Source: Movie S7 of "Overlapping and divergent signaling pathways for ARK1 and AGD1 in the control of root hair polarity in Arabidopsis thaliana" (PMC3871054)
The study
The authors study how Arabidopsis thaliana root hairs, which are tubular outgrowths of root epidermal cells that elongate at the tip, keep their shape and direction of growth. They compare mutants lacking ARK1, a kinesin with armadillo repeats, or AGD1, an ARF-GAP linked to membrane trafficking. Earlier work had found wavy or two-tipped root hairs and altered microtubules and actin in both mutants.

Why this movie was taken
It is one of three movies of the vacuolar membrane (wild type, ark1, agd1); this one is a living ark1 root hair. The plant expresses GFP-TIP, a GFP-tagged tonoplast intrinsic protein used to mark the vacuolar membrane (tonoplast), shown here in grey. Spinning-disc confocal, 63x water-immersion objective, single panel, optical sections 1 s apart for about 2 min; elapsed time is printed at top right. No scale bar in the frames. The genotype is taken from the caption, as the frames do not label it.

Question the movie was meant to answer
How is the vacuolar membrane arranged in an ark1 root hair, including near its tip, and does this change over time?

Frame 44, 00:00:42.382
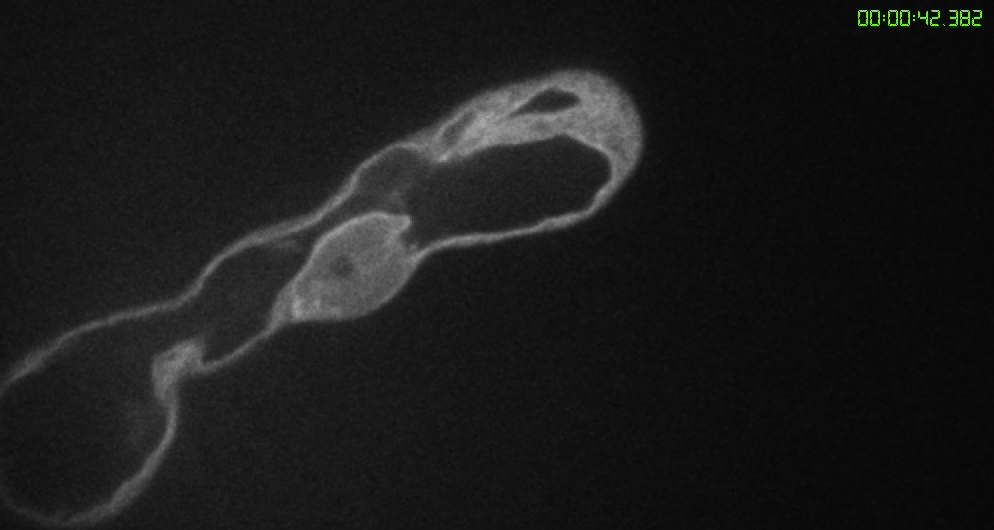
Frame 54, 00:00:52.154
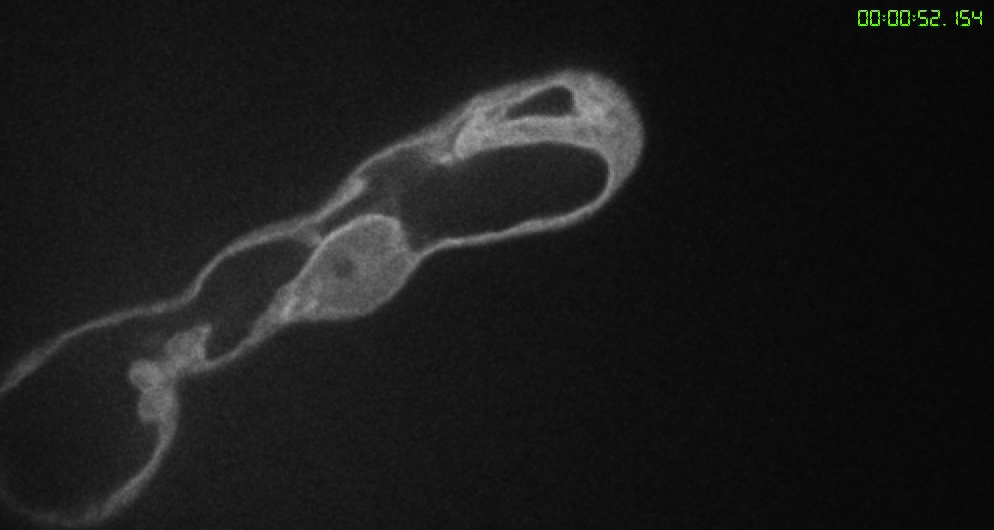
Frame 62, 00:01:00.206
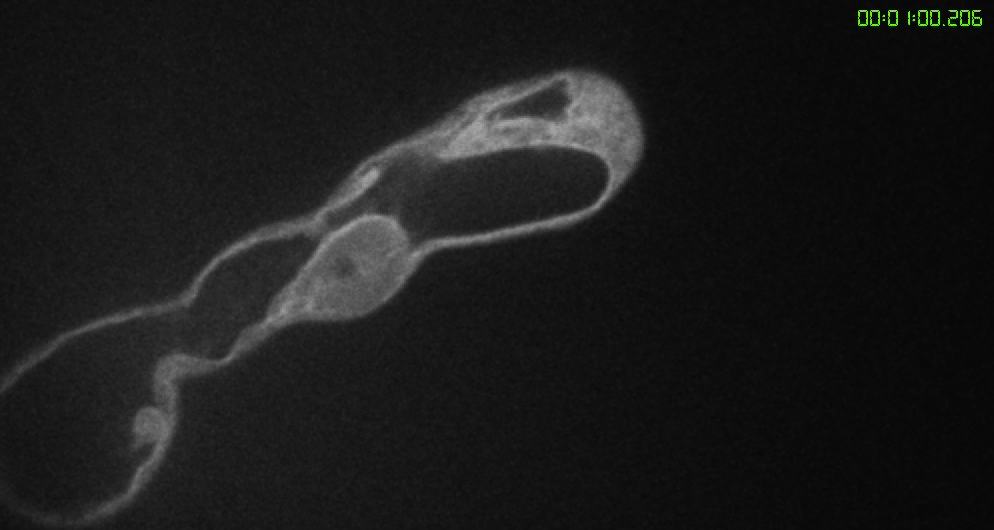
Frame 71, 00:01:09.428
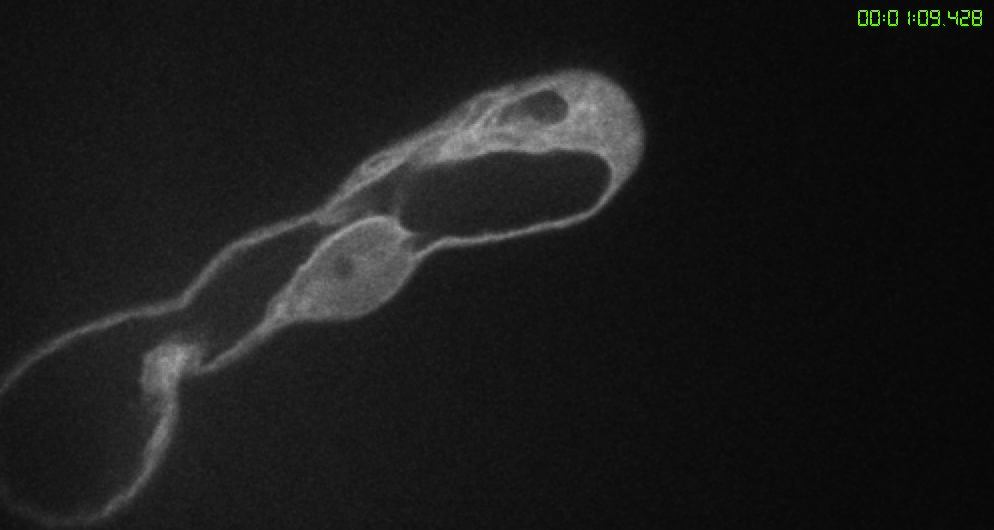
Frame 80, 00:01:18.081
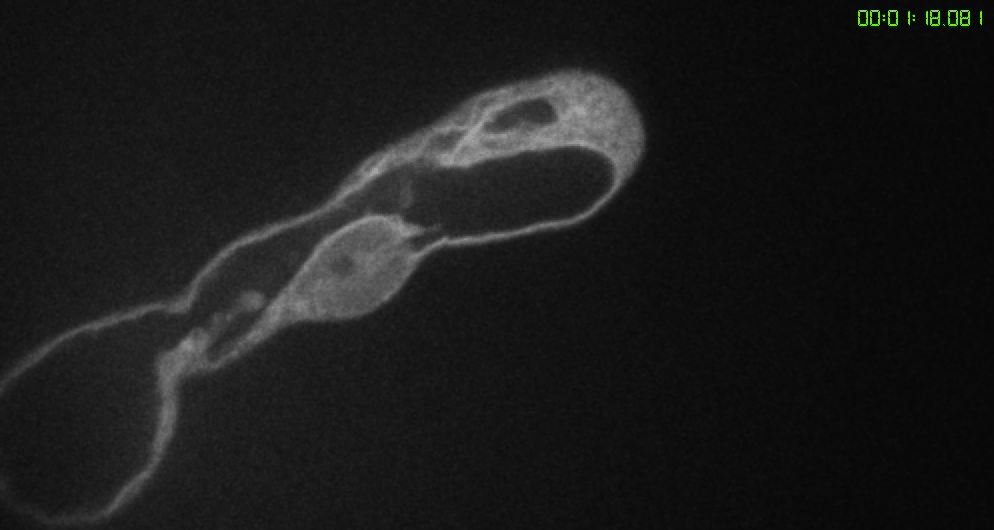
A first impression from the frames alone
The tip vacuole may already be a separate compartment, closed by a sheet that only later becomes sharp. Seen: before the partition is continuous (42-76 s), the space behind the tip vacuole is slightly hazier than the tip lumen, and by about 64-74 s the change is fairly abrupt along a faint line. A patch appears on this line at 77-78 s, then a strand rooted on the nucleus, and by 1:30 onward a boundary giving the vacuole a rounded rear. Inference: one sheet may be moving into focus or thickening, rather than strands breaking and re-forming. The alternative is real septation of one vacuole by cytoplasm. A sealed tip vacuole could change volume independently of the shank vacuole.

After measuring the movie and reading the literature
Membrane partition behind tip vacuole fades and returns
In one mutant root hair, a partition behind the vacuole nearest the tip starts as a free-ended tongue, spans the gap, almost fades and returns, so one flat optical section cannot show whether the tip vacuole is sealed; partitions in one wild-type and one agd1 hair also change between free-ended and spanning.

Whether the tip vacuole is sealed cannot be tested here: there is one optical plane, no z-stack and no dye in the lumen. What follows concerns one partition in one ark1 hair, with one wild-type and one agd1 hair for comparison.

Root hair vacuoles are often crossed by strands or sheets of cytoplasm wrapped in vacuolar membrane. The first reader proposed that such a sheet, just tipward of the nucleus, had closed off the tip vacuole before it became sharp.

The described changes are real. In frames 42-76 the pocket behind the line is slightly hazier than the tip lumen. By frames 65-75 a faint step lies along one line, above within-lumen noise in 30 of 31 rows of three sampled frames. A patch, a nucleus-rooted strand and a curved boundary follow.

The chosen window misses the first third. In frames 1-7 the partition is a tongue with a free end; in frames 9-33 it spans the gap brightly; it is weakest near 55-61 and returns after about 73. Its position hardly changes, so one structure probably persists, as the reader suspected. Yet the signal summed across it falls by about 60% in the weak phase, which tilting a uniform sheet would not explain.

One measurement goes against an open passage. The lowest barrier between the lumina, 3.6 grey levels, still exceeds the highest within-lumen value, 2.9. Out-of-focus haze or a thin oblique membrane would both do this. Lumen brightness itself does not show separate compartments, since the marker is in membrane and a similar gradient lies within the tip lumen.

The other two tonoplast movies behave alike. In wild type a free-ended tongue becomes a boundary (barrier 4 to 46 by frame 43), then partly weakens; in agd1 a spanning partition near the tip becomes free-ended after about frame 100. So changing partitions occur in 3 of 3 hairs and are not peculiar to ark1, although the full fade-and-return is clear only in ark1.

The paper reports dynamic membranes and vacuoles entering the apex. Figure 6B shows this partition, unremarked, with a "v" on each side. The supplement shows root lengths only. Reisen and colleagues found that single planes suggest several vacuoles in tobacco cells while 3D shows sheets with gaps and one lumen; mobile strands and sheets are known.

My reading, about 60%: a mobile, nucleus-anchored fold or sheet, with the lumina probably joined. A sheet complete throughout is about 20%. The mechanism is untested, and only this time course is new.

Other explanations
A. One sheet complete throughout, tilting or moving in focus (first reader's inference): about 20%. For: constant position; a residual barrier in 121/121 frames. Against: free end with control-level rows at frames 1-7; summed signal falls about 60% in frames 57-73, whereas tilting a uniform sheet should not lose signal (inference).
B. Septation of one vacuole into two during the movie: about 8%. For: barrier rises from 4.5 to 22-36. Against: an equally spanning partition at 9-33 had faded afterwards; the agd1 spanning partition opened in the plane. No 3D test.
C. Isolated strand or strands breaking and re-forming with wide openings: about 10%. For: strand-like root at 82-86; low barrier at 1-7 and 55-61. Against: continuous edge position and broad haze.
D. Whole-cell drift or refocus: about 2%. Nucleus, nucleolus and outline stay sharp and in place.
Lumen brightness as proof of separate compartments is rejected: the marker is membrane-targeted, lumen haze is probably out-of-focus light, and a comparable gradient (about 42 to 29) runs within the tip lumen itself.

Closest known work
PMC1190192 (Reisen 2005, opened at passages), nearest: in tobacco suspension cells single confocal planes suggest several vacuoles, but 3D reconstruction shows tonoplast sheets with gaps and one continuous lumen. Same: apparent compartments divided by a partition. Differs: cell type, 3D data, no time course of a partition in a root hair. PMC4411111 (Han 2015, opened): strands, sheets and bulbs are transient and mobile; strands known in Hydrocharis root hairs; apparent strands may be cross-sections of sheets. Differs: mainly cotyledon and hypocotyl. PMC4195547 (opened at passages): root hair VTI13; nothing on partitions in the passages returned. Left as new: only the frame-by-frame time course of this partition in one Arabidopsis root hair, and whether it ever seals. PMC12821817, PMC6801981 and PMC11635288 were seen only as search openings.

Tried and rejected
Lumen brightness as a continuity test: rejected (membrane marker). Threshold flooding: depends on threshold (at 50 lumina separate in frames 46-71, at 55 they join), replaced by lowest-barrier paths with a within-lumen control. Integrated excess after frame 109: discarded, baseline contaminated by flank cytoplasm. First agd1 barrier series: fixed mask failed as the hair moved; replaced by an outline-following mask, whose early frames are affected by a membrane mass at the right and whose last frame has the left seed off the lumen. My first report called the ark1 gap at frames 1-7 plainly open; the within-lumen control does not support that strength. Wild-type barrier also dips (30 at frame 25, 16-20 at 28-31, 45 to 25 between frames 61 and 115), without becoming free-ended. Grey levels are not calibrated between movies.

